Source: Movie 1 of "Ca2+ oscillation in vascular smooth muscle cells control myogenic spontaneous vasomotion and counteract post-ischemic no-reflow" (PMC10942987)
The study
The authors use two-photon microscopy through a cranial window in living, pentobarbital-anaesthetised mice to film brain blood vessels, and study wall movement, smooth muscle calcium and blood flow before and after a temporary blockage of the middle cerebral artery.

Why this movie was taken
It is part of the basic description of vessels in mice, with no stroke. In SMACreER:Ai47 mice, GFP (green) labels smooth muscle cells of the vessel wall, sparsely in venules. Rhodamine B-dextran (RhoB, red), injected into a vein, labels the vessel lumen. Three panels show the same field: green, red, and merge. Labels and arrows mark a venule, an arteriole and a penetrating arteriole (PA). There are 200 frames, about 1.08 s apart; the printed clock runs from 1.08 s to 216 s. Scale bar 60 µm.

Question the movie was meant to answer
Do the walls of the labelled vessels move over time, and how does each type of vessel behave?

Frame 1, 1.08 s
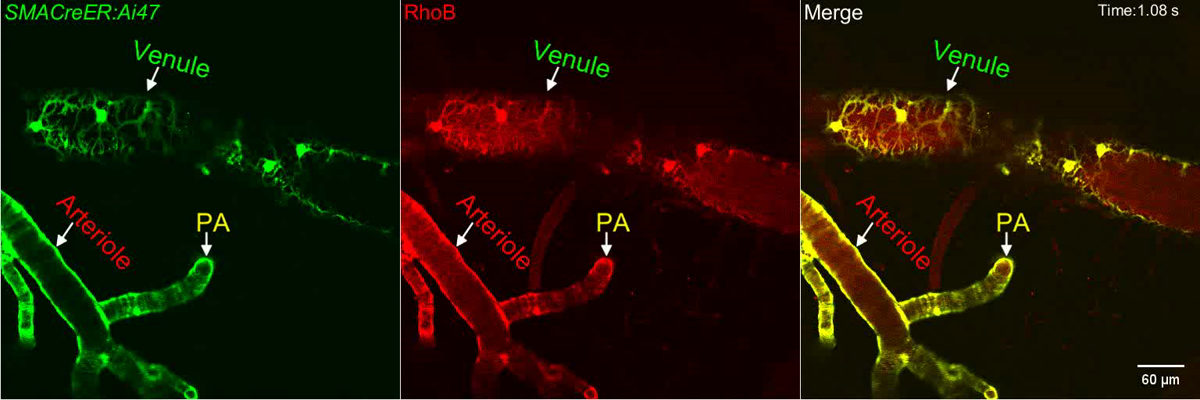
Arterial smooth muscle sets how much blood enters this patch of cortex. An arteriole on the brain surface gives off a side branch that becomes the penetrating arteriole (PA), which feeds the tissue below, and a wide venule drains blood away. GFP fills the smooth muscle cells along the arteriole and PA as a nearly continuous sleeve, with bands across the PA that fit cells wrapped around the tube. At its tip the sleeve closes into a ring, where the PA probably turns down into the cortex and is cut in cross-section. On the venule, a few labelled cells instead spread branched processes into an open mesh, a layout less suited to squeezing the vessel.

In other work, rising calcium in arterial muscle drives actomyosin shortening and narrows the lumen, and relaxation lets pressure widen it. Such slow cycles, called vasomotion, often run near 0.1 Hz, which one frame per second can follow.

At this moment the lumens are open and filled with RhoB-dextran: the arteriole is roughly 50 µm wide, the PA branch about 30 µm. The wall outline in the RhoB channel is probably GFP bleed-through, not leaked dye. GFP marks the cells, not their calcium, so contraction must be read from wall position over the coming frames.

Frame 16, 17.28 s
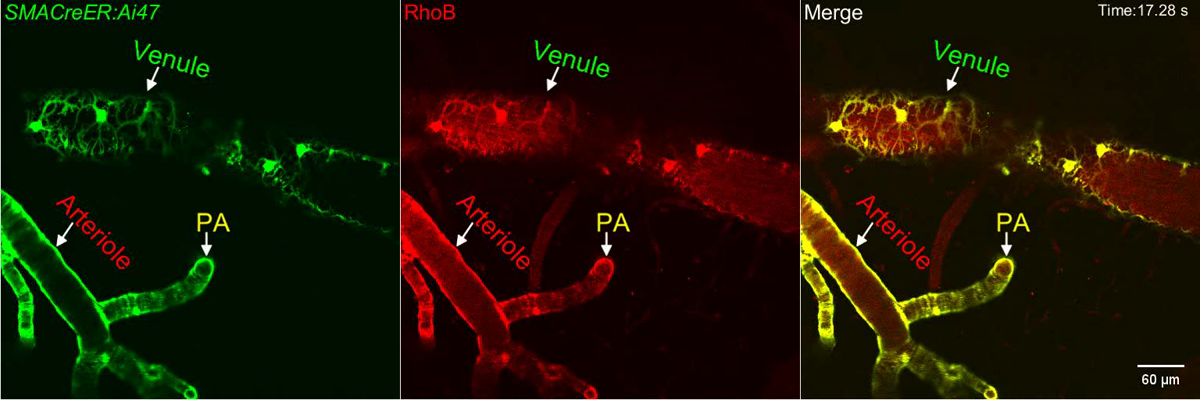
The arterial smooth muscle holds a nearly steady tone over these 16 s. The GFP-marked walls of the arteriole and PA stay in almost the same place, with no widening or narrowing that clearly exceeds frame-to-frame flicker. One or two cycles at 0.1 Hz would fit in this window, so any vasomotion here is either very small or slower than the window. Pentobarbital may contribute by damping the neural and vascular drive, but that is a guess. Steady tone would still need ongoing actomyosin force to balance blood pressure.

The venule also keeps its calibre, and the mesh of its sparse labelled cells neither tightens nor spreads.

RhoB signal in the arteriole lumen stays level, so plasma dye is steady. Some fine capillaries look easier to see than at the start, mainly because the first frame is coarsely encoded; this says nothing about perfusion. No spreading haze of dye suggests leakage into the tissue.

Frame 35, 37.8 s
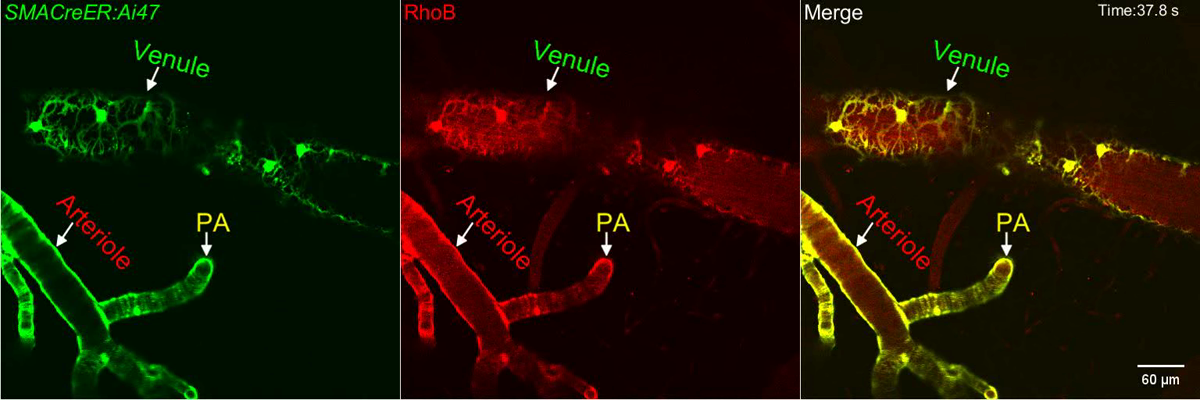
The arterial muscle is still holding its tone, and the observation now spans about 37 s, enough for three or four cycles at 0.1 Hz. The GFP-marked walls of the arteriole and PA keep their positions, and the PA's small ring at the tip neither closes nor opens in a sustained way. Large vasomotion at that rate is therefore less likely here, though diameter changes of a micrometre or two would be hard to see at this scale. A steady wall does not mean inactive muscle: calcium could fluctuate without enough net force to move it.

The venule's calibre and its cellular mesh also stay fixed. Fine streaks along its RhoB-filled lumen shift between frames, probably shadows of red cells passing during the scan, so blood seems to flow through it without visible wall movement. A dim vessel between venule and arteriole carries dye but no visible GFP, which fits a small vein with little or no labelled muscle. Lumen brightness only flickers.

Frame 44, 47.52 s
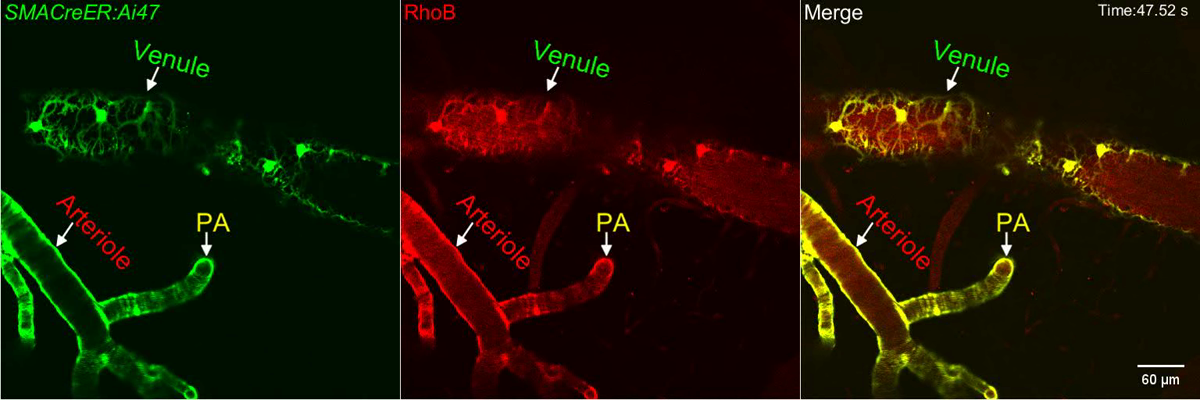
The arterial muscle again holds its calibre, and this interval of about 10 s samples roughly one full cycle at 0.1 Hz. At the intermediate times the GFP-marked walls of the arteriole, the PA and the neighbouring arteriolar branch stay in register, with no ordered narrowing and recovery. This weakens the case for large vasomotion at that rate, but slower or micrometre-scale changes remain possible. Probably, myosin activation by light-chain kinase and inactivation by phosphatase are near balance, so muscle force matches the pressure load; neither is measured here.

Heartbeat-driven wall motion cannot be judged: a mouse heart beats several times per second, far faster than one frame per 1.08 s.

The venule's labelled mesh also keeps its shape, while fine texture in its RhoB-filled lumen changes between frames, consistent with passing blood cells. Lumen brightness only flickers, giving no evidence of a lasting change in plasma dye.

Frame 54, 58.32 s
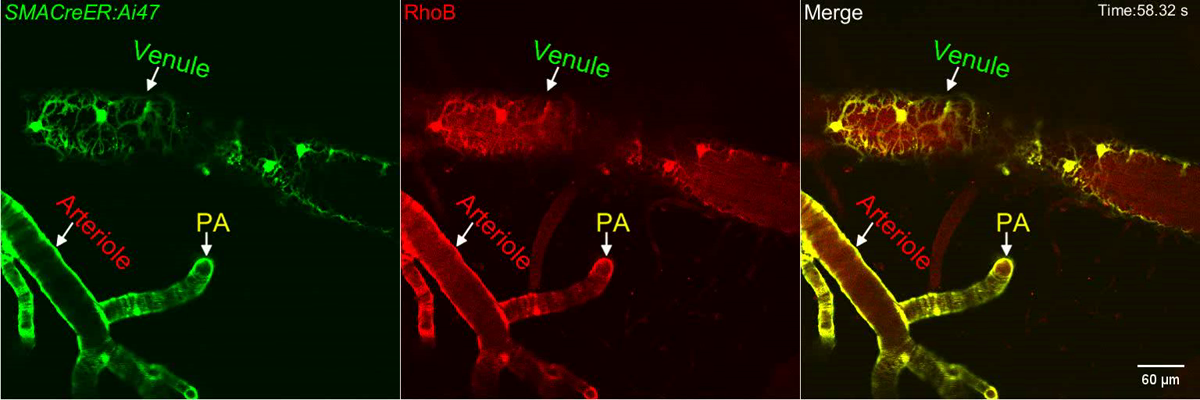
The arterial muscle still produces no clear constriction or dilation through this fifth 10-second stretch, close to a minute in all. The GFP-marked walls of the PA and the neighbouring arteriolar branch stay aligned. The middle of the arteriole narrows by about half a micrometre near 51 s and widens again within a few seconds, roughly a 1% change. Its wrapped muscle cells could have twitched briefly, but a change this small, seen over part of one vessel, lies near the limit of what this record can resolve. The wall edge and the bands across the lumen keep the same appearance, so there is no sign of cells indenting the wall one by one.

The venule gives a useful comparison: its branched cells and lumen edges hold their positions, while the texture of its RhoB-filled lumen keeps changing, consistent with continuing flow. Its wall probably sits passively at low pressure, though stillness alone cannot separate lack of force from steady force.

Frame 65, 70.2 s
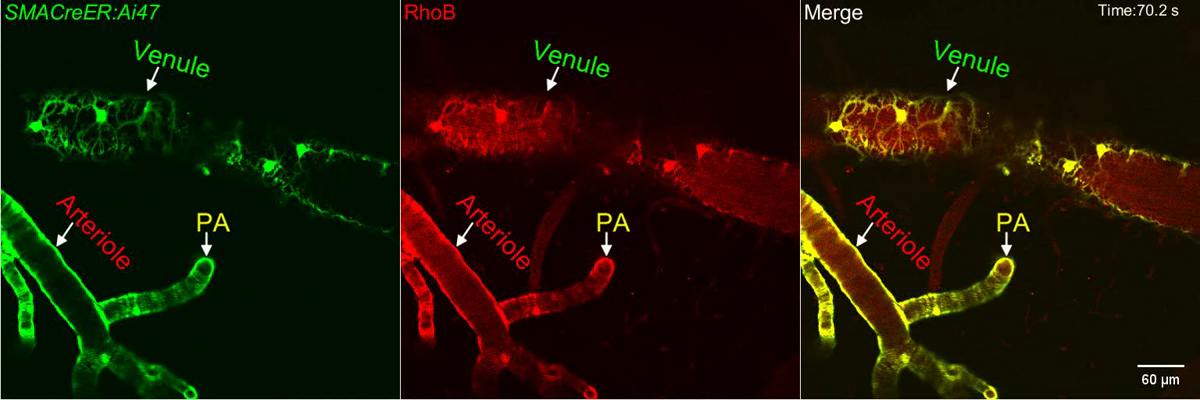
The arterial muscle begins to tighten very slightly. From about 65 s the arteriole and the first part of the PA narrow together, each by around half a micrometre, or 1 to 2%. The change is close to the limit of this record, but it appears at several places along the arteriole and in the PA at once, as expected if neighbouring muscle cells raise their force together. The branch beside the arteriole still keeps its width. The waviness of the arteriole's GFP-marked edge shows no trend, so there is no evidence of uneven tension between single cells.

Such a small change can still matter, because resistance depends so steeply on diameter: in an ideal tube, 1% narrowing raises it by about 4%.

The venule does not take part. Its labelled processes stay in register and its lumen keeps its width as the RhoB texture shifts, consistent with continuing flow past a still wall.

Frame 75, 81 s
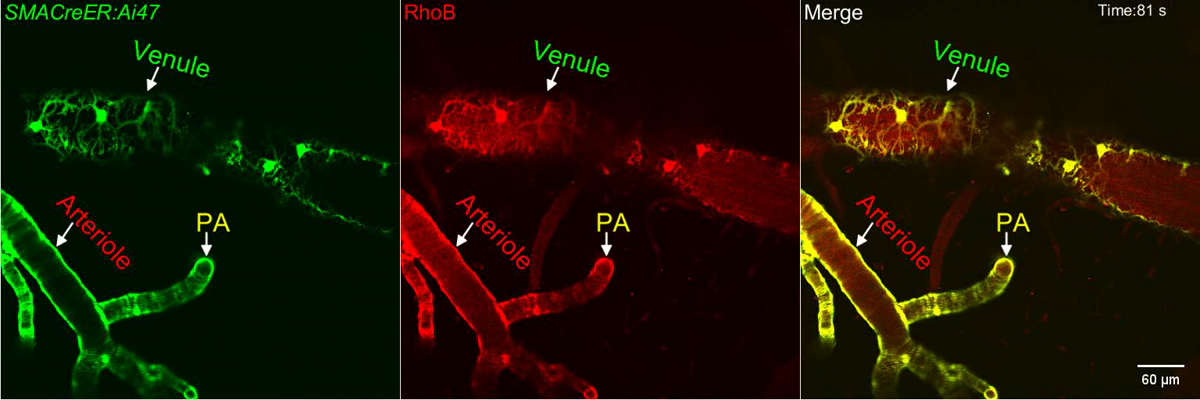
The slight tightening of the arterial muscle continues to about 80 s and involves the whole arterial tree in view. Over these 11 s the arteriole narrows by a further few tenths of a micrometre, the first part of the PA by about half a micrometre (near 2%), and the neighbouring branch by about 0.2 µm. Each change is tiny, but they go the same way at the same time. That is better explained by muscle cells sharing a signal, perhaps electrically through gap junctions, than by one vessel tilting in the imaging plane. There is no visible constriction by eye, and the arteriole's edge becomes no wavier.

The PA's tip ring varies only within flicker while its outer outline stays put, so I see no sphincter-like action there.

The venule's cell processes hold their spacing around a lumen of unchanged width. Only the texture of its lumen varies, consistent with continuing flow past a wall that does not join in.

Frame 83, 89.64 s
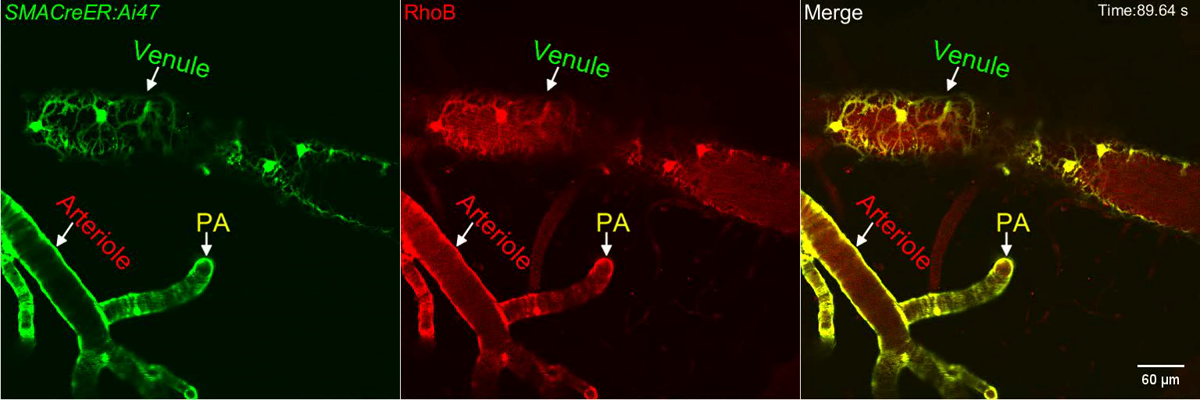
The arterial muscle gives back part of its slight tightening. Between 81 and 90 s the arteriole widens by about 0.2 to 0.6 µm and the PA by about 0.4 µm, with the neighbouring branch following by 0.1 µm, all close to 1%. This small fall and return over roughly 25 s is slower than the 0.1 Hz rhythm usually called vasomotion, and is near the limit of what can be measured here. A common change in muscle activation is the likeliest cause, since the segments widen together.

The arteriole's GFP-marked edge becomes, if anything, smoother and its cross-bands fainter, which would fit muscle cells letting the wall out, although a small shift in depth could do the same. Some fine capillaries in the tissue become easier to see, which does suggest a slight depth shift as well.

The venule's cell mesh stays fixed while oblique streaks in its lumen rearrange, consistent with red cells still flowing past a still wall.

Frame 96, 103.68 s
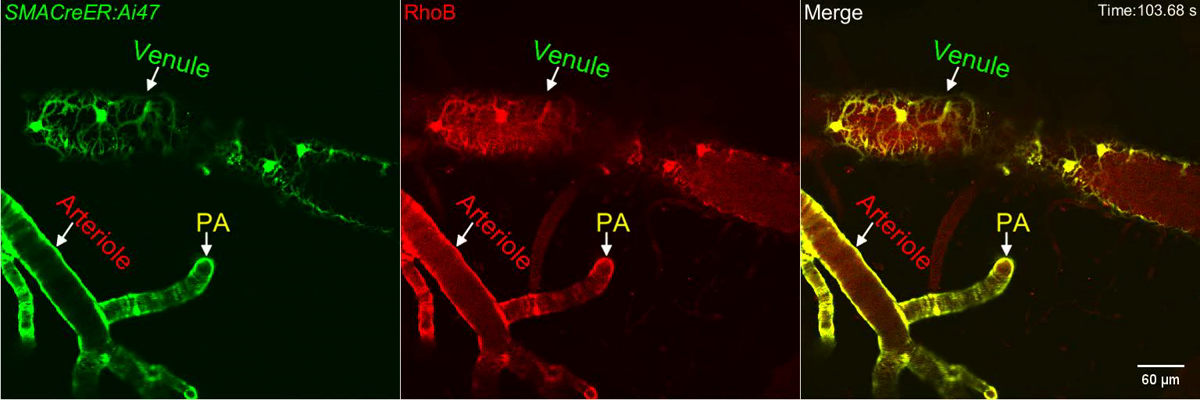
The arterial muscle holds its calibre over these 14 s. The GFP-marked walls of the arteriole, PA and neighbouring branch waver only within frame-to-frame flicker, although the arteriole and PA are now about 1 to 4% narrower than at the start. The muscle has therefore probably raised its tone slightly and is keeping it there. The record spans about 104 s, time for roughly ten cycles at 0.1 Hz, and no large swing at that rate has appeared. The arteriole's cross-bands stay visible throughout, probably reflecting the wrapped arrangement of the muscle cells.

Holding a calibre this long probably needs little cross-bridge turnover: in other work, smooth muscle maintains tone with slowly cycling myosin at low energy cost. Endothelial nitric oxide may balance that tone here, but this is a guess.

The venule's labelled cells keep their processes in place around a lumen of steady width. Its RhoB streaks become finer and grainier between frames, consistent with moving blood cells, though their speed cannot be read from this.

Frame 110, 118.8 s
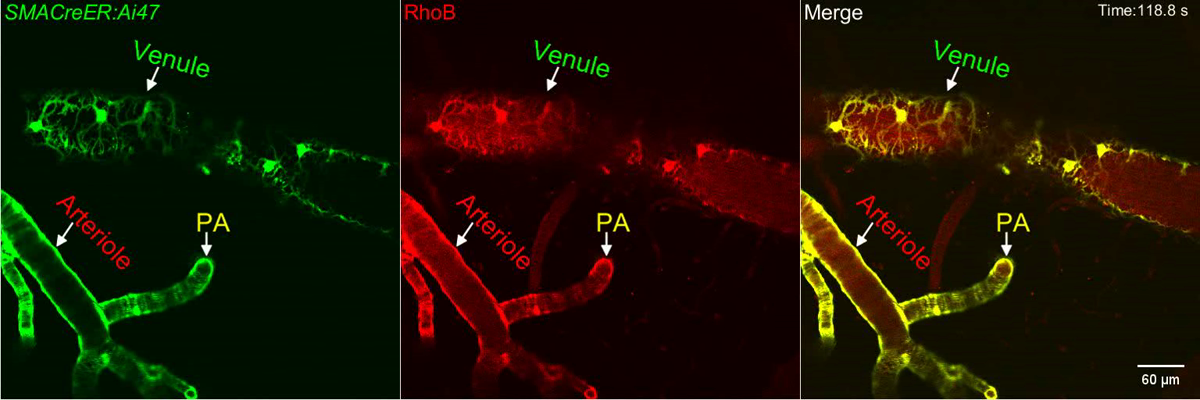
The arterial muscle starts to constrict at the end of this interval. Until about 115 s the arteriole, PA and neighbouring branch keep their calibre. In the last 3 s all three begin to narrow, by about 0.5 to 1 µm in the arteriole, 0.7 µm in the first part of the PA and 0.4 µm in the branch. The arteriole's two walls start moving inward toward each other, so this is narrowing rather than sideways drift of the vessel.

The simultaneous start favours a signal that reaches the muscle of the whole tree at once, or spreads faster than one frame can show. A nerve signal, a change in pressure or electrical coupling between cells could do this; none is measured.

Small movements count here. In an idealised tube, resistance scales with the inverse fourth power of diameter, so losing 0.7 µm from the roughly 29 µm PA would raise it by about 10%.

The venule's labelled cells keep their branches and spacing, and its lumen width does not change as its RhoB texture varies.

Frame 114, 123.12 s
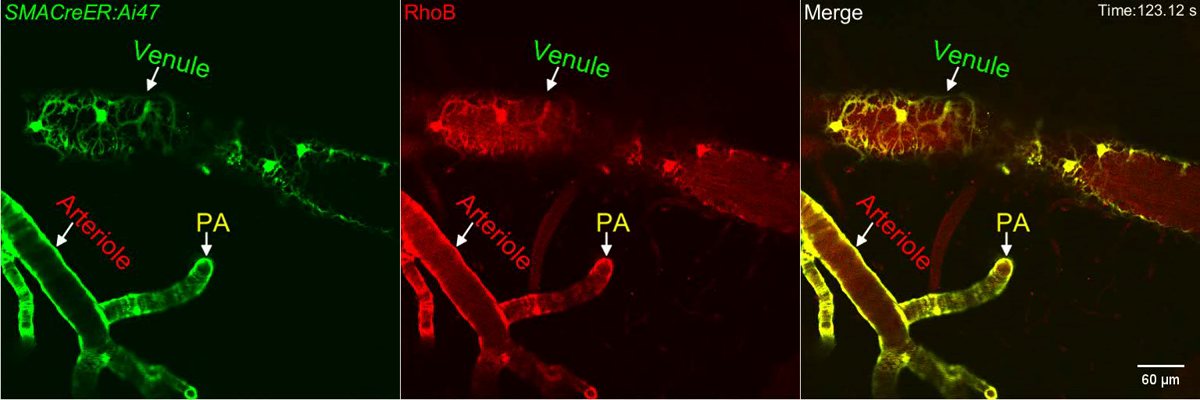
The arterial muscle is now constricting quickly. In these 4 s the arteriole loses about another 0.7 µm, and the PA and neighbouring branch narrow by a few tenths of a micrometre. The arteriole's GFP-marked walls close in from both sides. Since about 115 s the arteriole has lost 2 to 3% of its outer width, already more than at any earlier moment. The different segments pass the halfway point of the narrowing within a few seconds of each other, with no clear order, so the muscle of the whole tree is probably being activated together.

Actomyosin shortening is the likeliest cause. A shift in depth is less likely: narrowing a tube cut near its middle by this much needs several micrometres of movement, yet the venular mesh looks the same and the capillaries are no clearer.

The venule's labelled cells keep their processes in place, while its RhoB texture changes from fine grain to longer streaks along the vessel, consistent with red cells in parallel streams. Blood seems to keep draining past a still wall.

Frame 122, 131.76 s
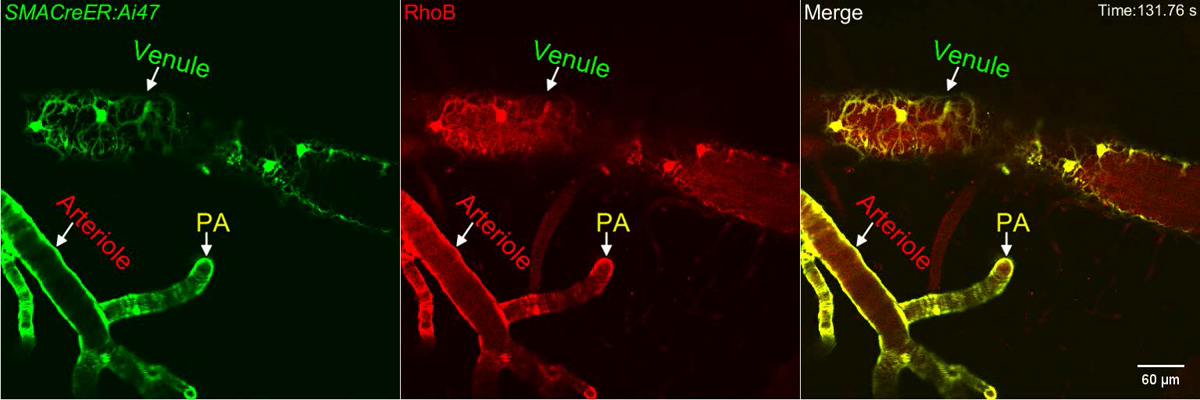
The arterial muscle keeps shortening and brings the whole arterial tree close to its narrowest state. By 132 s the arteriole measures about 45 µm across in its upper and middle part, some 4% less than at 110 s, and its lumen narrows proportionally more. The first part of the PA has lost about 4% and the neighbouring branch nearly 4%. The constriction is therefore shared rather than local.

The arteriole's GFP-marked edge becomes more scalloped and its cross-bands stand out more. Muscle cells wrapped around the tube would probably do this as they contract, since each pulls on its own short ring and thickens as it shortens.

The venule's fine processes stay equally sharp and in place, so a shift of the whole brain does not explain the narrowing. Its two walls move by no more than about 0.2 µm relative to each other, under half a percent of its width, and its RhoB streaks give way to finer grain, consistent with blood cells still passing a still wall.

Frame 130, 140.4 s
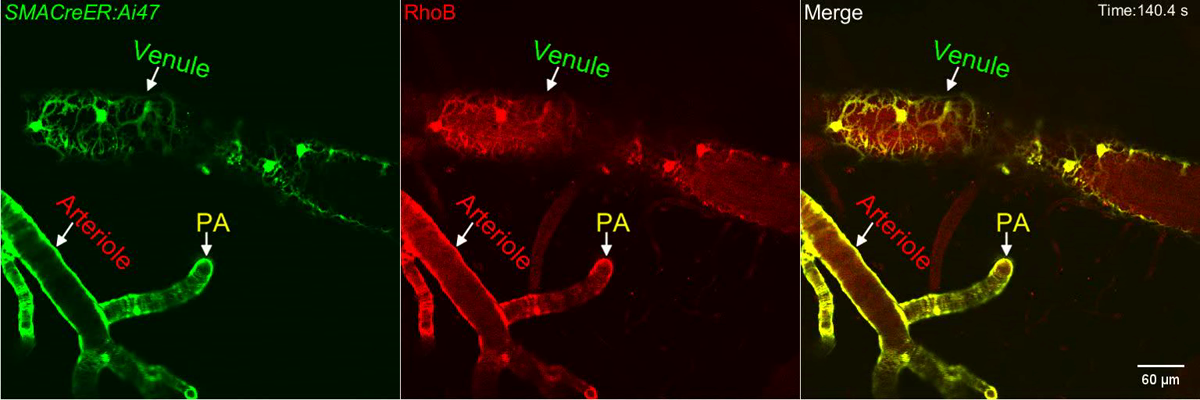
The arterial muscle reaches peak constriction in this interval and then begins to let go. The arteriole, PA and neighbouring branch are narrowest between about 132 and 139 s, each some 3 to 5% below their width at 110 s, and most have started to widen by 140 s. The shared timing in a pial arteriole, its PA and a nearby branch suggests muscle acting as one unit. Coupling through gap junctions or a common pressure or nerve signal could link them, but none is reported here.

For the tissue, the effect is larger than it looks: in an idealised tube, a 4% loss of diameter raises resistance by almost a fifth. Flow probably dips, though it is not measured.

The arteriole's cross-bands remain most distinct at this time, as expected while wrapped cells are shortened.

The venule's branched cells and lumen width stay fixed through the peak, while its fine RhoB texture keeps changing. Its wall neither joins the contraction nor visibly collapses while arterial inflow is probably reduced.

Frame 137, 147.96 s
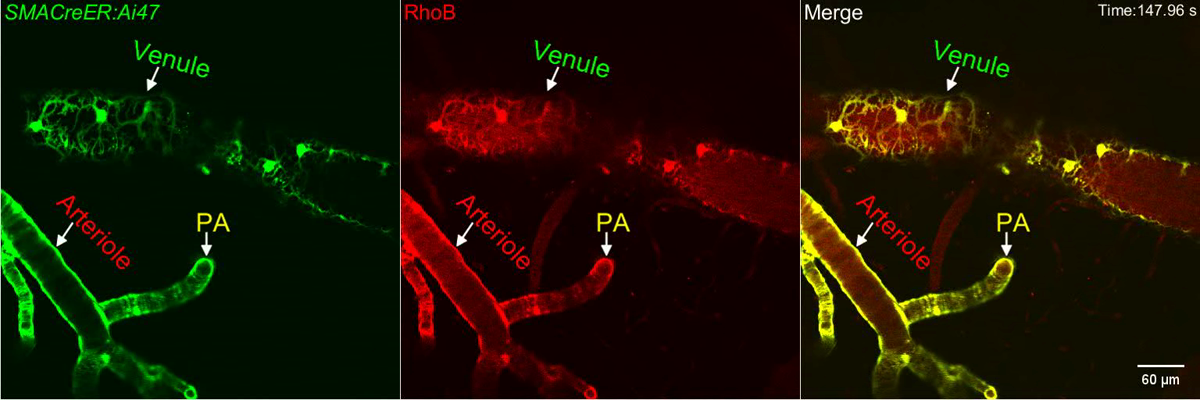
The arterial muscle is relaxing. Over these 7.5 s the arteriole regains roughly 0.5 µm, and the PA and neighbouring branch widen by about 0.4 to 0.6 µm, so each segment is near halfway back by 148 s. The walls of the arteriole move outward again on both sides. Constriction and relaxation therefore form one slow event, with the return somewhat slower than the onset.

Relaxation of this kind probably follows falling muscle calcium and dephosphorylation of myosin, after which blood pressure pushes the wall out again. In other work, calcium in cortical arterial muscle runs opposite to diameter during vasomotion [PMC8294852], but neither calcium nor pressure is reported here. Myogenic feedback may also help: reduced wall stretch in a narrowed vessel would lower the drive to contract.

The venule's branched cells and lumen width stay fixed, while fine RhoB streaks along the lumen rearrange, consistent with red cells still passing. Its stillness through both phases shows that the movement belongs to the arterial wall and not to the whole field.

